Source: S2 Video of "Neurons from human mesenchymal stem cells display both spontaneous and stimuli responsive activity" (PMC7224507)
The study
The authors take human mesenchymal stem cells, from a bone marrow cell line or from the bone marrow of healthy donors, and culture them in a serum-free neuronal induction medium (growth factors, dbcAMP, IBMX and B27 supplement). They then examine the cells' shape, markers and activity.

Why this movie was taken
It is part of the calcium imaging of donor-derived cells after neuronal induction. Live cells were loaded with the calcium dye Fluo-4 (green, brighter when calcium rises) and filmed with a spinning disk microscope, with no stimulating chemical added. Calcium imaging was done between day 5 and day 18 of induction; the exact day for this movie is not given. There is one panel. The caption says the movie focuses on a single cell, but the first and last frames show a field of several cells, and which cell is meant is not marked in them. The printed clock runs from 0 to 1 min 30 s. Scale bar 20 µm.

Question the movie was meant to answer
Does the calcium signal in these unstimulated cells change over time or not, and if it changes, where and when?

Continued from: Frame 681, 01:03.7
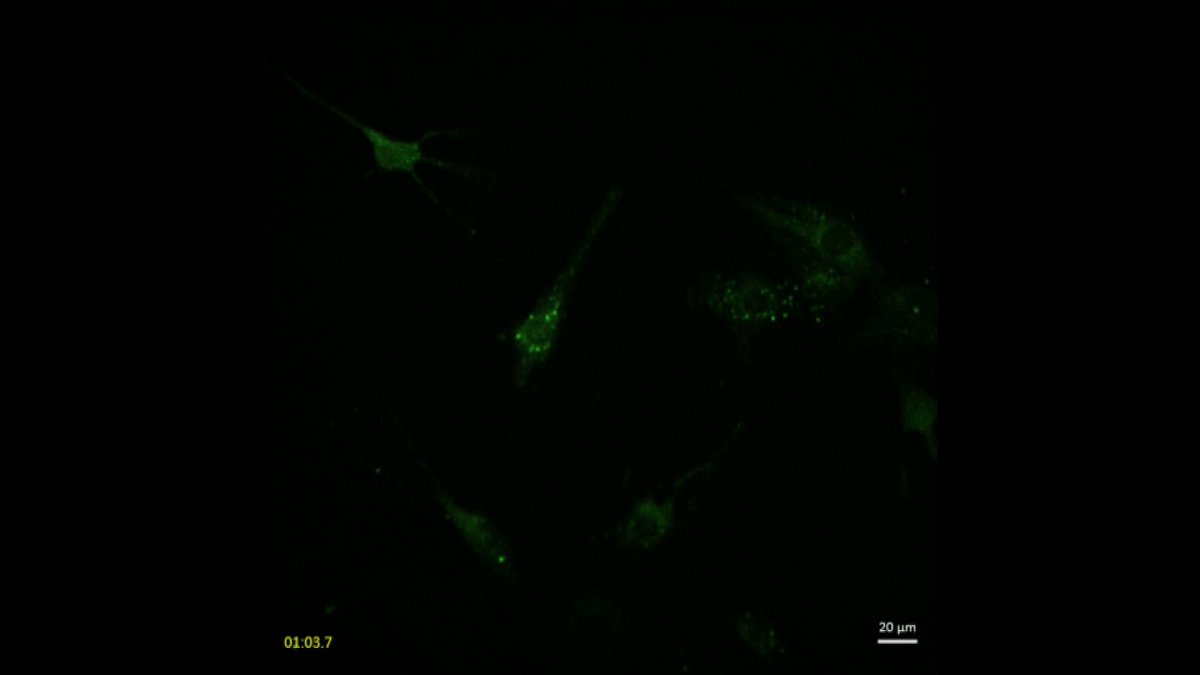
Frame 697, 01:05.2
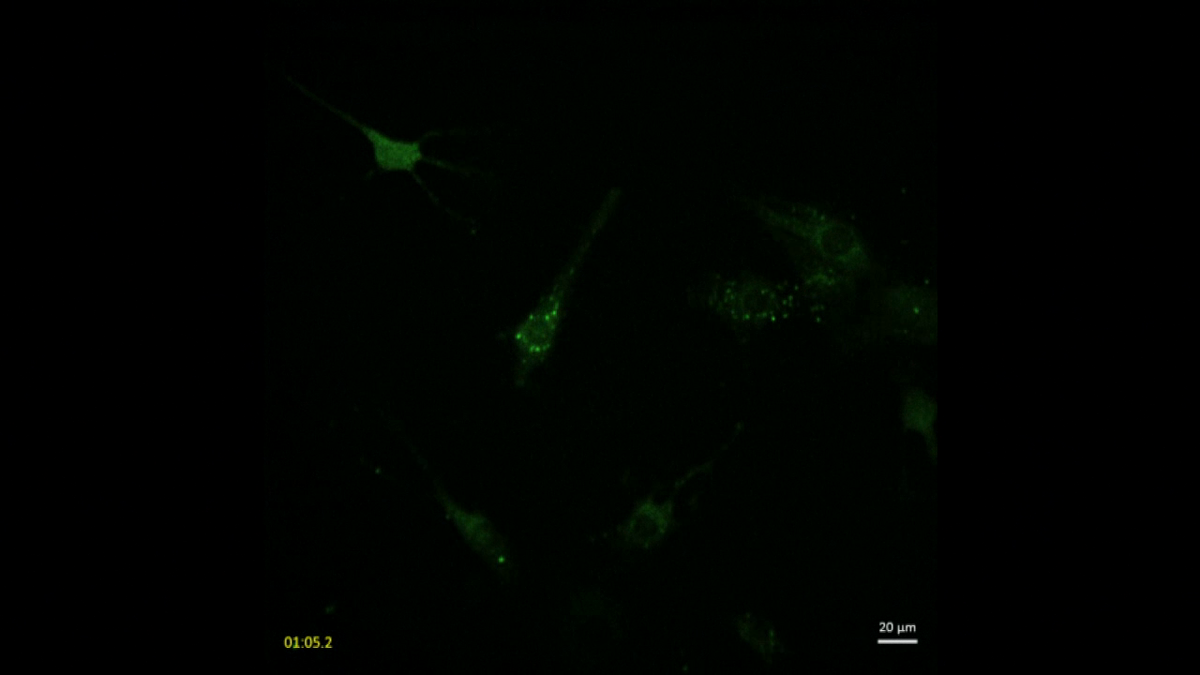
The multipolar cell now makes its main calcium rise. After a pause near half above rest, its body nearly doubles in Fluo-4 signal within about a second and a half, most of it in the last image, and becomes almost uniformly bright with no separate nucleus. Calcium is probably filling both cytosol and nucleus through the nuclear pores. The compact cell's nucleus stays dark and the spindle-shaped cell does not brighten further, so neither focus nor illumination explains it. A small step followed by a steep upstroke fits ER release that becomes self-reinforcing once calcium passes a threshold, but a burst of firing with voltage-gated entry would look similar.

The stretches of the processes nearest the body brighten with it in the last image, while their outer parts do not. This rise therefore starts in the body, unlike the earlier ones that stayed in the processes, though glow from the bright body may add a little.

The flat cell above the small edge cell fills quickly too, from about 64 s, and reaches nearly twice its resting level by 65.2 s. It is an event of its own, about 4 s behind the edge cell, which holds its rise. That order would fit a signal passing between neighbours, without showing one.

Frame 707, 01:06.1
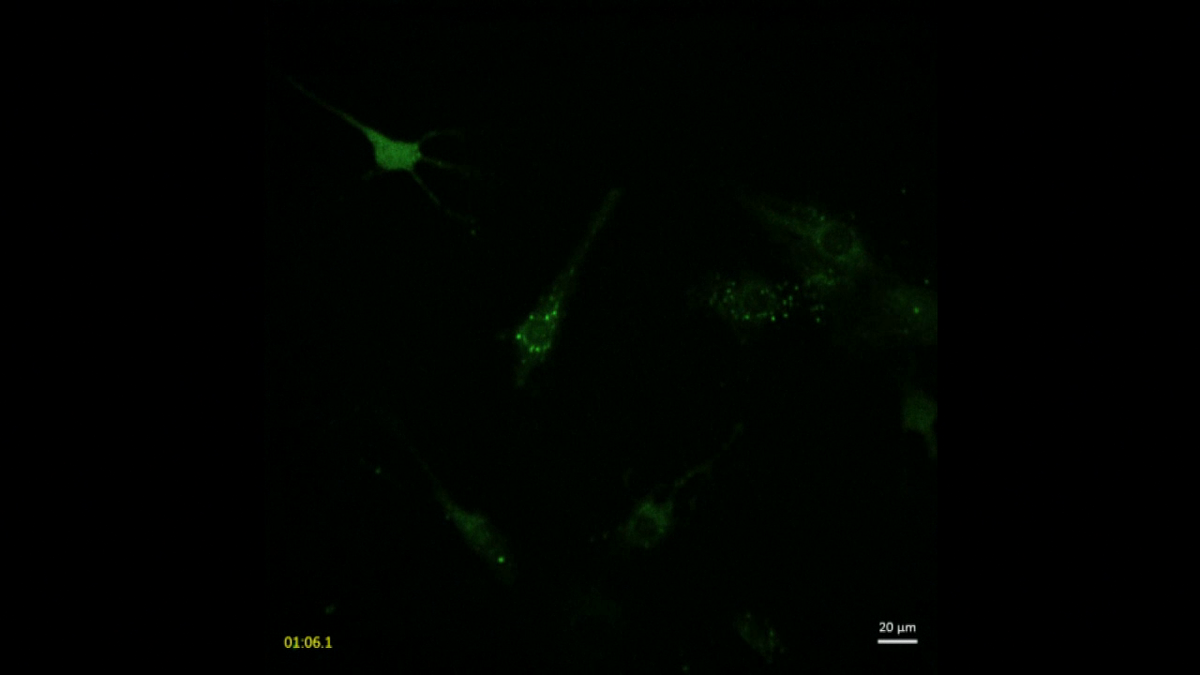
The multipolar cell's calcium reaches its peak: over about a second its Fluo-4 signal climbs only a few per cent further through the whole body, still with no separate nucleus. Its processes join in. The thick base of the long process now brightens clearly, and the lower process begins to brighten beyond its first stretch, while the far ends stay faint. Because the body brightened first, calcium or the IP3 that releases it is probably spreading outward. In the long process this is the reverse of the wave that came in from its far end 15 s earlier, so the same branch can carry calcium in either direction. Channels opening along the processes could give the same order, and thin processes cross the detection threshold late.

The punctate spindle-shaped cell and the compact cell do not brighten alongside it, so the rise belongs to this cell. A climb that takes several seconds in all still suits ER release or sustained entry better than one spike, without excluding repeated firing.

The flat cell near the edge stops climbing and holds its level. The small edge cell looks slightly fainter, too little to call a decline.

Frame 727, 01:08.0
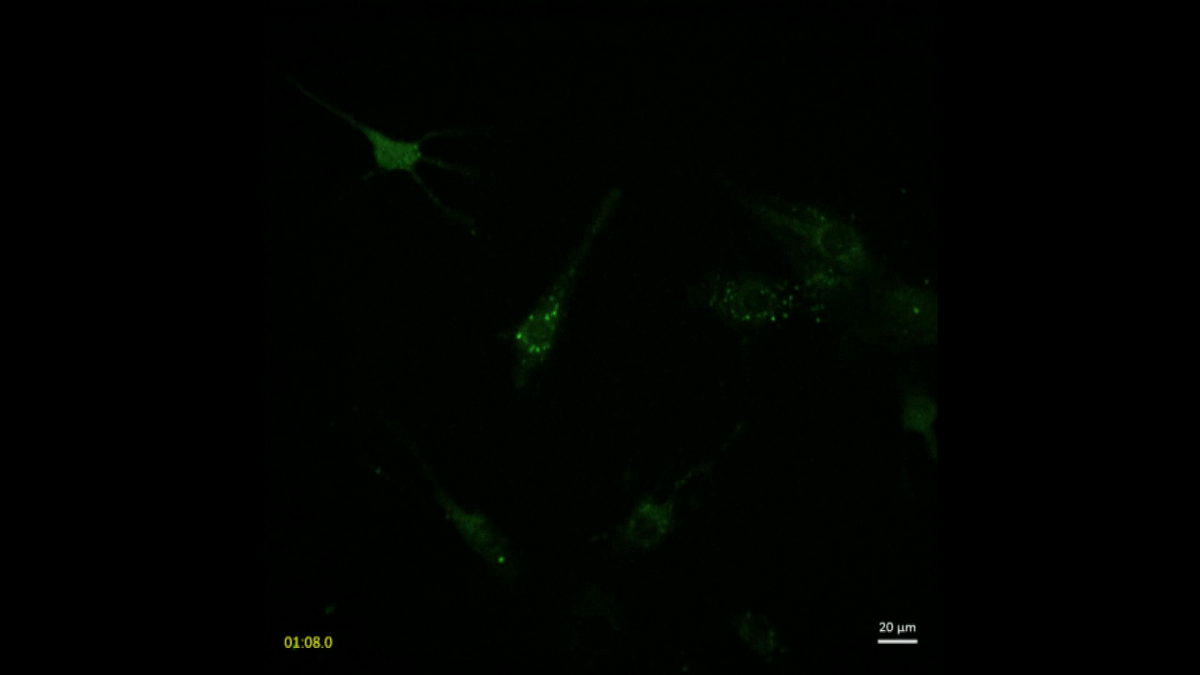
The multipolar cell has passed its calcium peak in the body, while its processes are still filling. Fluo-4 in the body falls gradually from about 1:06.6 and is clearly dimmer by 1:08.0, though no darker nucleus has reappeared. The punctate spindle-shaped cell does not dim with it, so bleaching or a lamp change is unlikely. Pumps are probably starting to outpace release or entry.

Meanwhile the lower process becomes a continuous line out to its tip from about 1:07, and the curved upper one can be followed farther out. This strengthens the body-first, outward order. The signal covers roughly 40 µm within two or three seconds, probably too fast for buffered calcium diffusing alone, so release or entry along the process may be relaying it. Late detection in thin processes remains an alternative.

This peak is briefer than the compact cell's plateau, but its slow onset still does not show neuronal firing. The compact cell stays near rest, and the small edge cell remains elevated.

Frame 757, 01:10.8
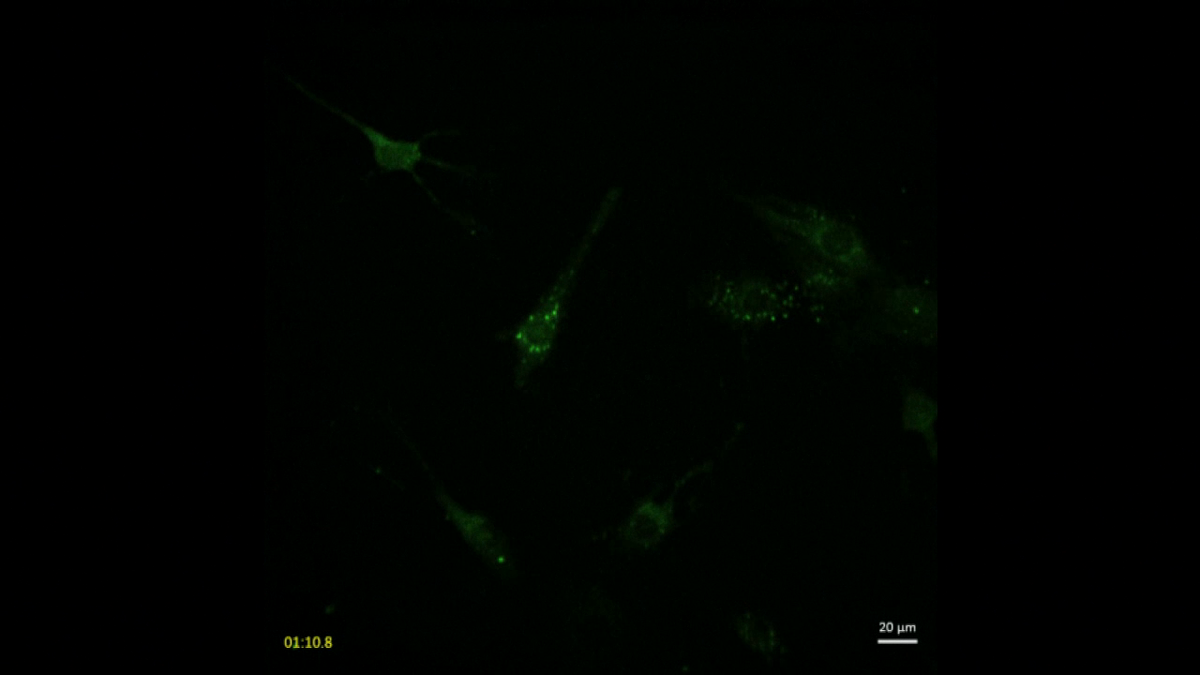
The multipolar cell keeps clearing calcium, and its processes now follow the body down. Fluo-4 in the body falls gradually throughout, and its centre is becoming slightly darker than the rim, perhaps the nucleus starting to reappear. The lower process stays traceable toward its tip until about 1:10, then breaks up and fades by 1:10.8. So the body both rises and falls first.

Thin processes have a large membrane area for their volume, so their pumps should empty them quickly. Their late fading probably means they were still being supplied, by spread from the body or by local release or entry. Fluo-4 releases calcium within milliseconds, so this fall over more than four seconds reflects the cell's own clearance, perhaps against lingering release. It is slower than a typical decay after one spike, though a spike train could produce it.

The small edge cell also looks dimmer, probably starting its decline, while the punctate spindle-shaped cell barely changes, which argues against a shared loss. The compact cell keeps its dark nucleus, with no second rise.

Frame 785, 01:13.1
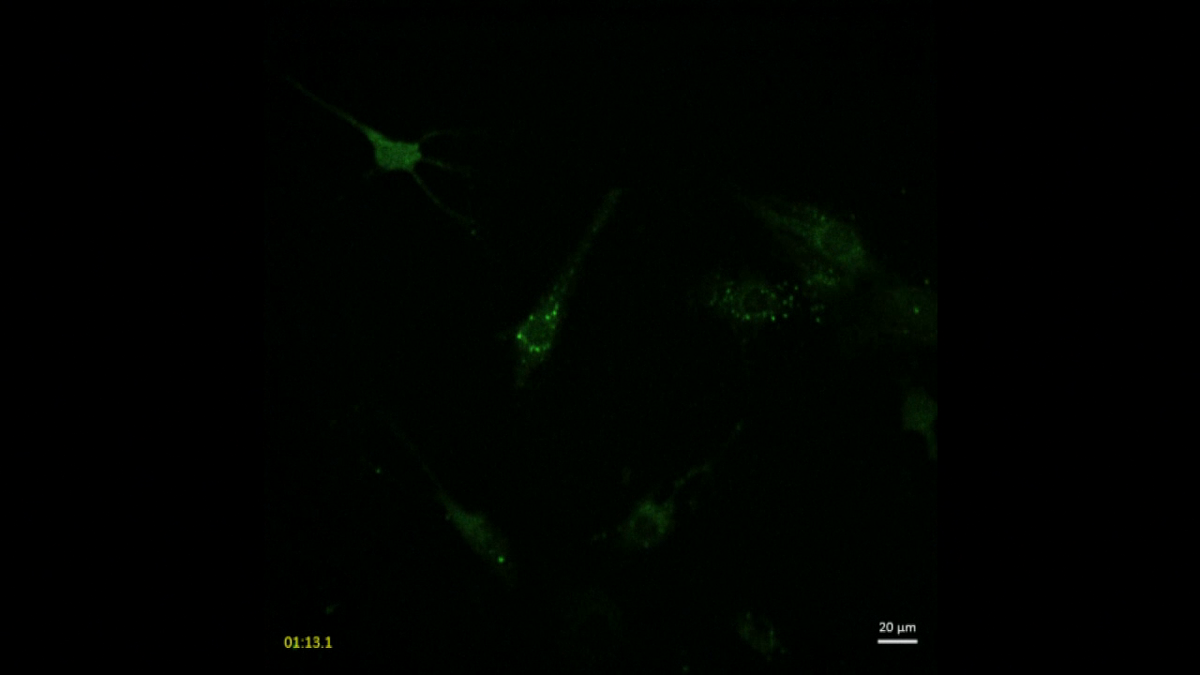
The multipolar cell stops clearing calcium and begins a second rise, so it is no longer showing a single isolated event. Fluo-4 in its body is lowest at about 1:10 to 1:11, still roughly a fifth of the way up from rest to the first peak, and climbs again in steps from about 1:11.5, with the whole body evenly filled by 1:13.1. The compact cell keeps its dark nucleus and the punctate spindle-shaped cell does not brighten, so this is not a shared focus or lamp change.

The lower process brightens again, its first stretch with the body and its middle about a second later, which repeats the body-first order of this pair.

This climb is more gradual than the steep upstroke of the first. It begins only about 5 s after the first peak, far sooner than the oscillations of undifferentiated stem cells (at least 26 s apart in PMC4999807, though sampled only every 10 s). Bursts of firing with voltage-gated entry are therefore plausible; repeated ER release from partly refilled stores remains possible, and two rises do not yet establish a rhythm.

The elongated cell above the punctate cluster also begins a rise: its dark nucleus gains Fluo-4 from about 1:11. Its neighbour, the flat cell, is already declining, as is the small edge cell.

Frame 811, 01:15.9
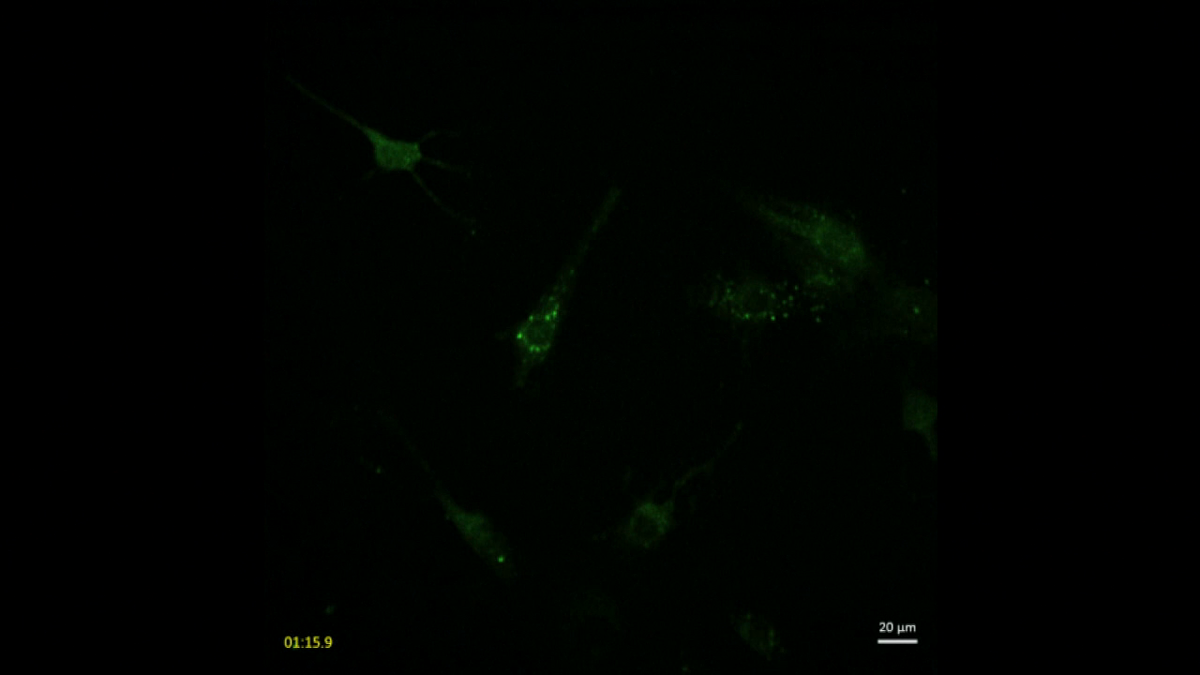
The multipolar cell passes its second calcium peak and clears it quickly. Its body climbs until about 1:14, stays near that level until 1:15.0, and has lost more than half of the rise by 1:15.9, though no dark nucleus has clearly reappeared. The two peaks are about 7.5 s apart, and the second is roughly 70% as high as the first. The lower process weakens at nearly the same time, so any lag behind the body is too short to resolve. A rise of this length needs continuing supply, from a spike train or from ER release with entry; a smaller second peak would fit stores that had not refilled, but also a shorter burst.

The elongated cell above the punctate cluster keeps rising. Its nucleus is now clearly filled, and the signal spreads from the body, next to the flat cell, out along the tapering end, which brightens only after about 1:15. That slow spread, of the order of 10 µm/s, fits ER release triggering release farther along. The compact cell's nucleus stays dark, so focus is unlikely. The edge, flat and elongated cells have now risen in turn, each some 50 to 60 µm from the last, which a signal relayed between neighbours could explain, though no signal is seen in the gaps.

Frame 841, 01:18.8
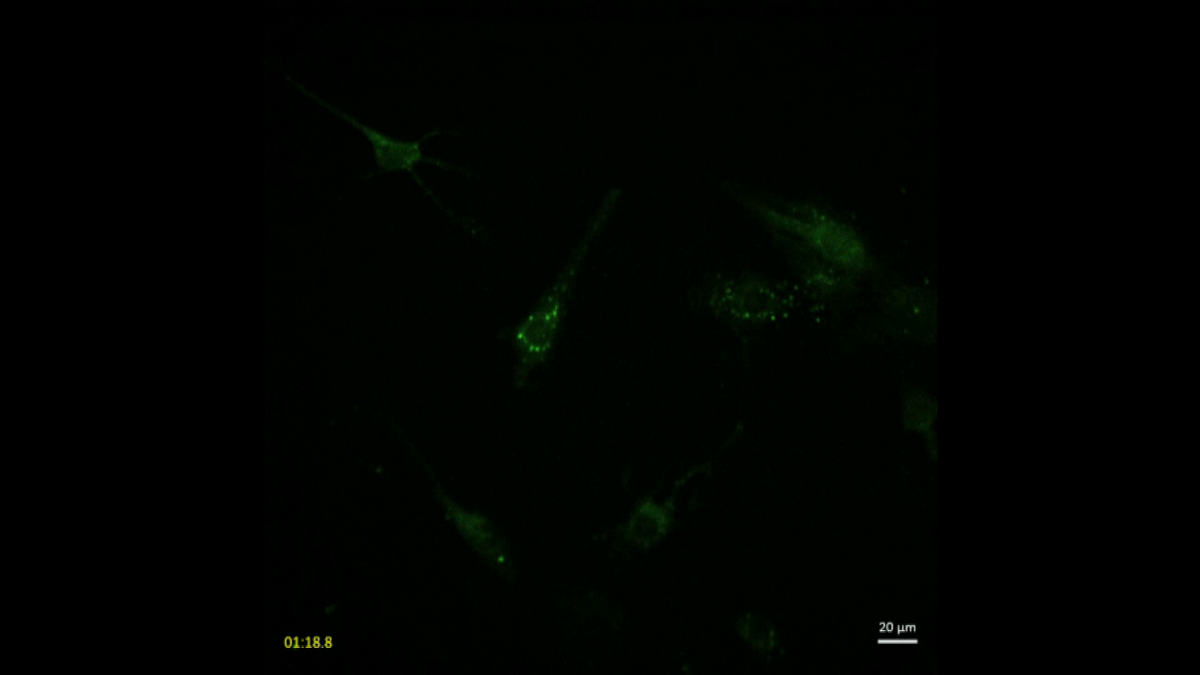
The multipolar cell finishes clearing its second calcium rise and is close to rest. Most of the remaining fall is over by about 1:16.5, and by 1:18.8 a darker centre, probably the nucleus, lies inside a brighter rim, clearer than in the dip between the two rises. The lower process fades to a faint, beaded line. The punctate spindle-shaped cell loses much less, so bleaching does not explain the fall. Pumps probably have little remaining release or entry to work against. If the two rises were the start of a rhythm of about 7.5 s, a third would be due near 1:21.

The elongated cell above the punctate cluster climbs strongly. Fluo-4 in its nucleus is now more than twice its resting level and the whole body is evenly filled, with the tapering end brighter too. Its rise has taken about 8 s so far, much slower than the others, so release or entry must still exceed what its pumps remove. It brightens while the multipolar cell dims, so the two are not synchronised. The small edge cell and the flat cell above it continue to decline, and the compact cell stays near rest.

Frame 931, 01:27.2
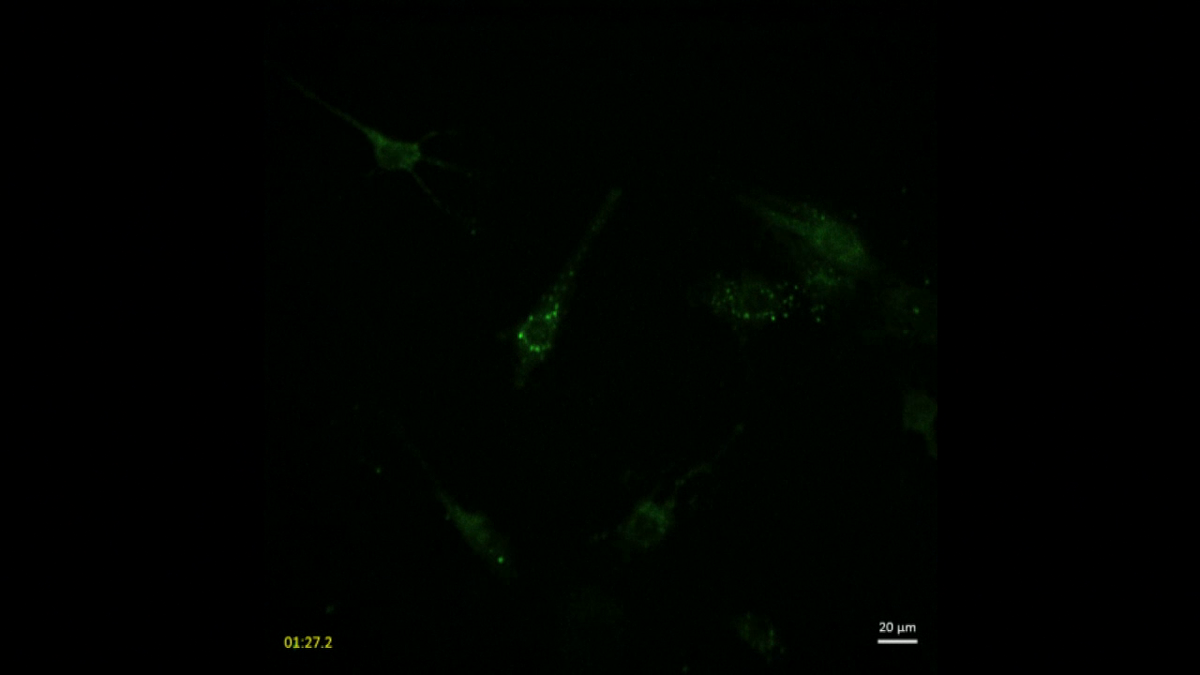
The elongated cell above the punctate cluster passes its peak and starts to clear its calcium. Fluo-4 in its nucleus is highest at about 1:21 and has lost roughly a quarter of the rise by 1:27, though the nucleus is still filled. A climb of about 10 s and a slower fall make this the slowest rise and fall in the field, best explained by store release with sustained entry and pumps that gain only gradually.

The multipolar cell completes its return to rest and starts no third rise. Its nucleus is a clearer dark centre inside a brighter rim, and its lower process has thinned to a faint, broken line. About 13 s have passed since the second peak, well beyond the 7.5 s between the two, so a steady rhythm looks unlikely. A pair of events, from two bursts of firing or from two rounds of ER release, fits better, and an irregular rhythm remains possible.

The flat cell near the edge is almost back at rest, while the small edge cell and the punctate spindle-shaped cell are still slightly raised and falling. The compact cell's nucleus stays darker than its rim, so nearly a minute after its first rise began it has not repeated.

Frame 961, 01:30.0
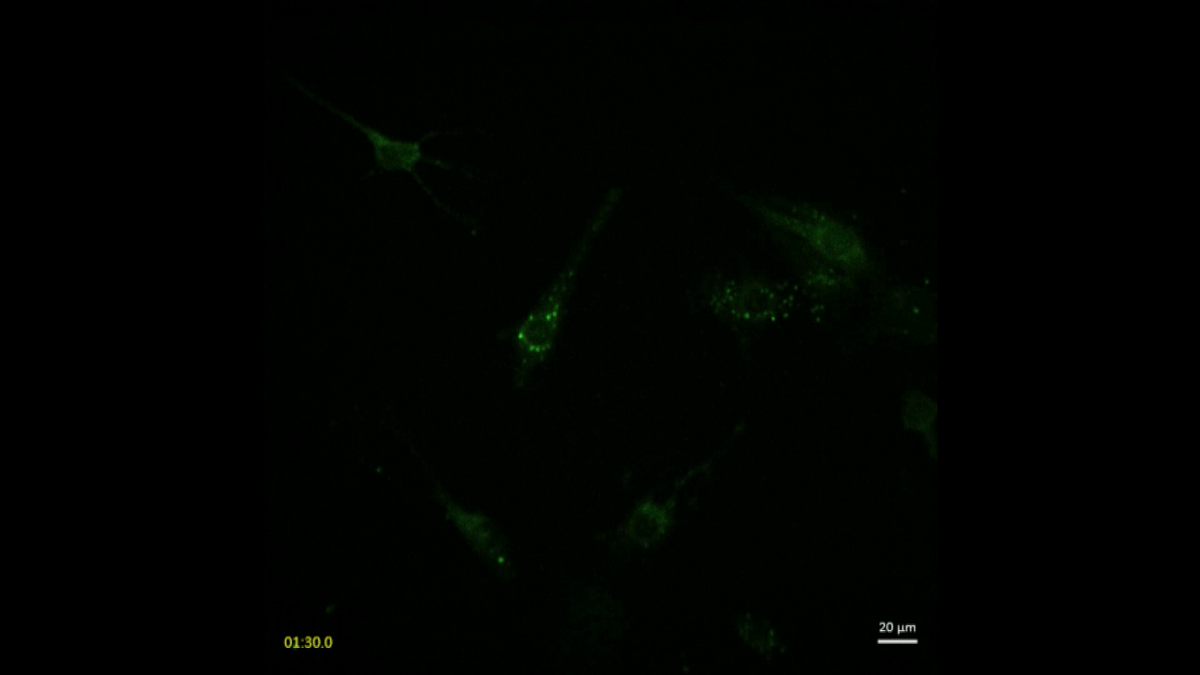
One cell begins a new calcium rise as the movie ends: the very faint flat cell beside the compact cell, which fills in from about 1:27.7 and holds to 1:30.0. It is smaller than this cell's first rise and its signal is weak, so it is only probable, but it would be a repeat after about a minute, in the range of slow stem-cell oscillations. The compact cell, which followed it last time, keeps its dark nucleus so far. The multipolar cell stays at rest. The elongated cell goes on clearing calcium, with its nucleus still brighter than before its rise.

Across the movie, calcium did change without stimulation, in most cells. The small isolated, faint flat, compact, spindle-shaped, edge, flat and elongated cells each showed a slow rise lasting roughly 15 s or more. The multipolar cell showed two body rises about 7.5 s apart, in which the body led the processes, but before them its processes had risen on their own, including a wave that came in along the long process. ER release probably explains the slow events; the multipolar pair could also reflect firing. Fluo-4 alone cannot separate these. Blocking sodium or calcium channels, or emptying ER stores, would test the source.

